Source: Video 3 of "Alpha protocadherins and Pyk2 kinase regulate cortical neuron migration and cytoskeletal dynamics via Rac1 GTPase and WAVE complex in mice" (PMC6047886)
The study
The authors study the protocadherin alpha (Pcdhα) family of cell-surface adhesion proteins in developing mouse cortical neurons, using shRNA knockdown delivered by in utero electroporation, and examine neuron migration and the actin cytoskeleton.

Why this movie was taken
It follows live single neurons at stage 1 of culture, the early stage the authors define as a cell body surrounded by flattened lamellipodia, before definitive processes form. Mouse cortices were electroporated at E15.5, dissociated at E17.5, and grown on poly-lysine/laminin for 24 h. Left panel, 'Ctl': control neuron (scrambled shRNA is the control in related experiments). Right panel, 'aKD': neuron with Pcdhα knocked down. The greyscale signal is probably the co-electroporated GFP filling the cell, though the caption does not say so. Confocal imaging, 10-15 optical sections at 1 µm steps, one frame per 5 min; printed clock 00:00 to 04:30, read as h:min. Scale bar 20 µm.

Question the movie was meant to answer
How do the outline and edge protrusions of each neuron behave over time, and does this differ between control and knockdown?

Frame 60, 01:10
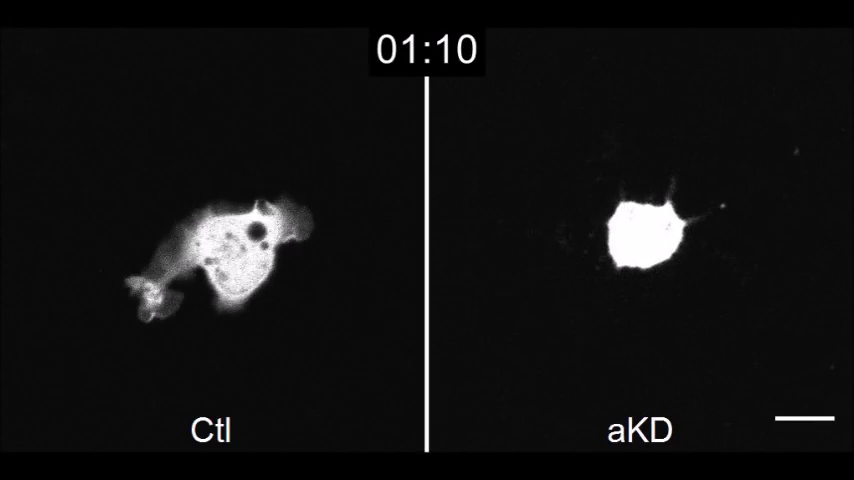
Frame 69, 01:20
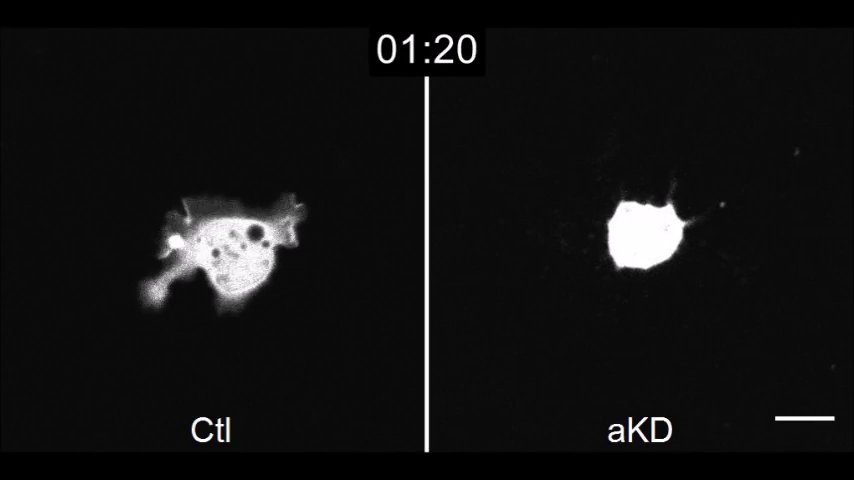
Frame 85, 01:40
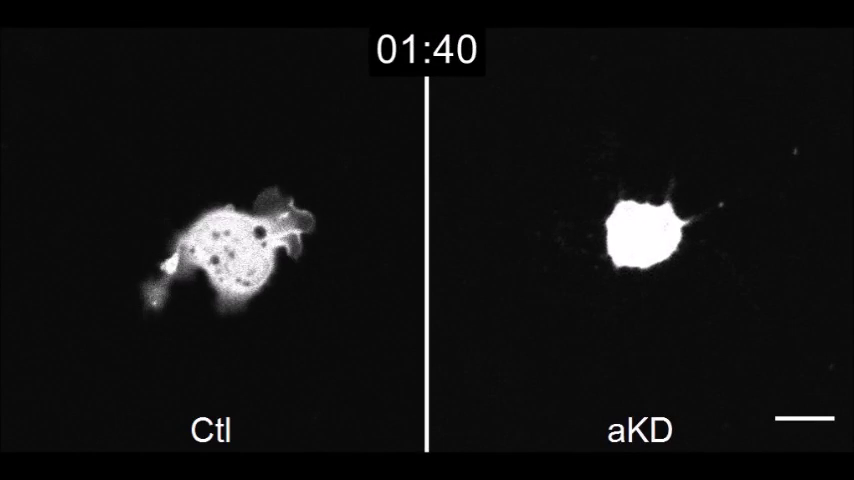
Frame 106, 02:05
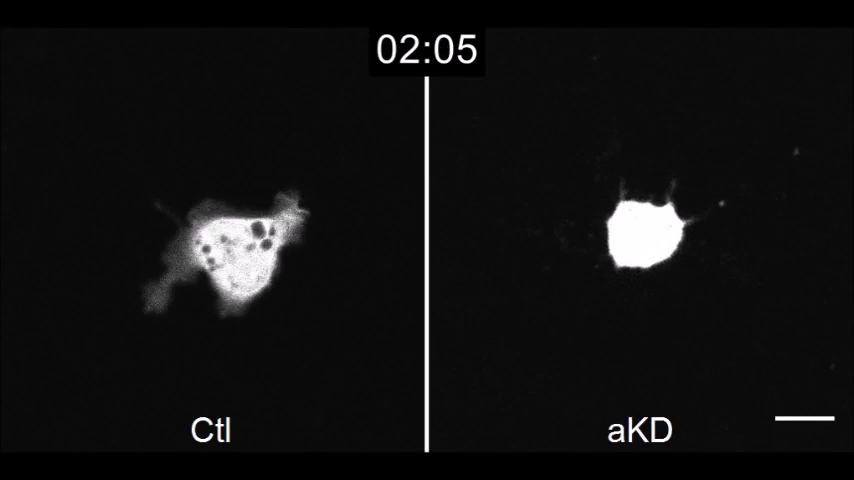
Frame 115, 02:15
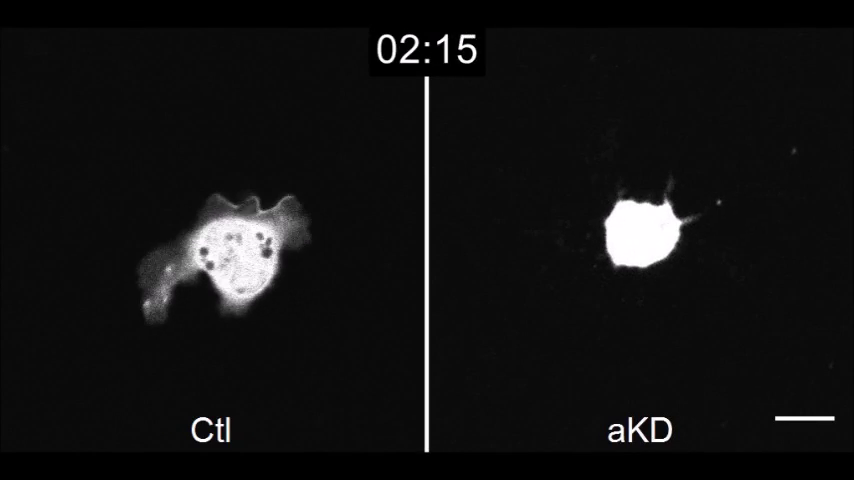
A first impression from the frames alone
Ruffle or cytoplasm packets may travel repeatedly from the junction to the extension tip, like growth-cone-like actin waves but at stage 1. Seen: a compact bright mass at the junction at 01:20 is followed by a bright, spread tip at 01:30. A looped fold at the junction at 02:10 is followed at 02:15 by a widened neck with bright spots along the extension and at its tip. A bright-edged junction lobe at 03:40 precedes a small bright ring at the tip at 03:50. Junction loops at 04:15 precede a thick bright neck and tip at 04:20. Rough contact-sheet distances are about 19 µm in 10 min (first pair) and 10 µm in 5 min (second), so both pairs fit about 2 µm/min. Known: growth-cone-like actin waves travel outward along neurites of cultured neurons at a few µm/min. Inference: the notes read these as separate local collapses, but they could be one outward-moving event that starts before a definitive neurite exists. At 5 min sampling, the pairing of events is not proven.

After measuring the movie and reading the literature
Ruffling bouts, no proven outward waves
In one young nerve cell, an arm alternates between still and ruffling periods; its neck and tip brighten together at 5-minute sampling, and only one of the four proposed base-to-tip events begins with a quiet tip.

The test this claim needs, F-actin and a volume marker imaged every 10-20 s, cannot be run here. The tests that could be run, on one extension of one control neuron at 55 time points, do not support repeated outward travel, and their power is low.

The extension is lively: sheets at its tip, neck and flank open, fold and flatten in bouts separated by smooth, dim periods. The first reader proposed that a packet forms at the junction and runs to the tip, like actin waves in established neurites. All four cited junction images are real. In only one of four, 02:10, was the tip quiet beforehand; at 03:40 tip signal was already falling. A compact junction mass at 01:40 was followed by a quiet tip. Neck and tip rise together (r 0.79), with the tip-first lag slightly stronger than the neck-first lag, neither direction significant. A kymograph velocity test finds no outward bias.

Several results lean the other way. An uncited sequence at 02:45-02:55 also fits outward order. Tip activity follows junction events somewhat more often than chance, lowest p 0.09 over eight settings. Junction-to-neck asymmetry is minutely outward, not significant. Strong synthetic packets were recovered in only 0.40-0.57 of trials, weak ones less. Rare or fast outward events would escape.

Video 4 shows what travel looks like in this preparation. In one stage-2 control neuron a lamella on the short neurite peaks 31, 49 and at least 64 µm from the soma in successive frames, and later 46 then 19 µm. On the long neurite a swelling drifts inward from about 98 to 50 µm and then outward to 132 µm. Identity between frames is inferred. The short-neurite speed is about 1.1 µm/min by the 15-min clock or 3.3 by the 5-min caption; these disagree.

The paper reports constant extension and retraction of control lamellipodia at both stages. Fig 5, Fig 5-supplement 1, Fig 6 and Fig 6-supplement 1 show sizes, counts and sparse frames, with no direction or wave. Nearest opened work, PMC13538037, describes soma-initiated waves entering a single neurite in neurons that already have neurites; others give 2-3 µm/min.

What is seen is bout-like, near-synchronous ruffling, covered in outline by the paper. Its cause, and whether the bright features are folds or packets, is untested.

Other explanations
1. Repeated outward growth-cone-like waves at stage 1 (first reader). For: 02:10-02:20; 02:45-02:55; apparent speed like published waves. Against: 1 of 4 cited events has a quiet tip first, no outward bias, the 01:40 failure. About 7%.
2. One or two outward events among local ruffles. Not excluded; about 20%, overlapping the main reading.
3. Inward, tip-first spread. For: 18 of 18 settings lean this way (not independent); the bout at about 205 min rises at the tip before neck and junction. Against: p inward 0.27 (mean) and 0.10 (fold) for neck-tip, a check. About 15%, overlapping.
4. Focus or display artefact. Against: soma sharpness uncorrelated, folds crisp. Local defocus at the extension was not tested. About 4%.
5. Whole-cell excitation. Against: the opposite lobe is weakly anticorrelated with the tip (r about -0.3) and the dorsal edge about -0.1. About 3%.

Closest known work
Nearest opened: PMC13538037 (passages): soma-initiated actin waves enter a single neurite of unpolarized DIV-1 cortical neurons, 2.6 per hour, after neurites retract. Same: the proposed start at the cell body. Differs: Lifeact, tracked waves, and neurites already present.
PMC5741660 (passages): hippocampal neurites, 2-3 µm/min, 2-3 per hour, mainly outward, also visible with a membrane dye. Differs: definite neurites.
PMC5372798 (passages): waves on patterned neurites, mean intervals about 23-27 min (80 min in one geometry).
PMC4805541 (passages; abstract): waves migrate from cell body to neurite tips and widen the shaft in multi-neurite cells.
PMC6168249 (abstract only): bidirectional actin blobs in dendrites, about 1 µm/min.
Left as new: nothing established. A tracked stage-1 wave was not found in six title/abstract searches, but this movie does not supply one.

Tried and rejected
Drift correction and uncorrected repeats; wide and core kymographs; fold signal versus mean GFP; permutation, phase-randomised, block and circular-shift nulls. Simple permutation made neck-to-tip at +5 to +10 min look significant (p printed 0.0 of 2,000), but it ignores autocorrelation and the reverse lag is stronger; rejected as evidence of outward travel. Rhythm: tip autocorrelation has a trough at 20-25 min and a weak rise (0.32) at 75 min, about 3.5 cycles; not claimed. Opposite lobe as whole-cell control. Video 4 width kymograph as a visible travelling case; its bar was not auto-detected, 68 px = 40 µm was read from the displayed frame. The Video 3 statistics were not rerun on Video 4. A statement in my first draft that the 01:40 mass was brighter than most cited ones was withdrawn: its junction rank is 65, peaking at 90 five minutes later.

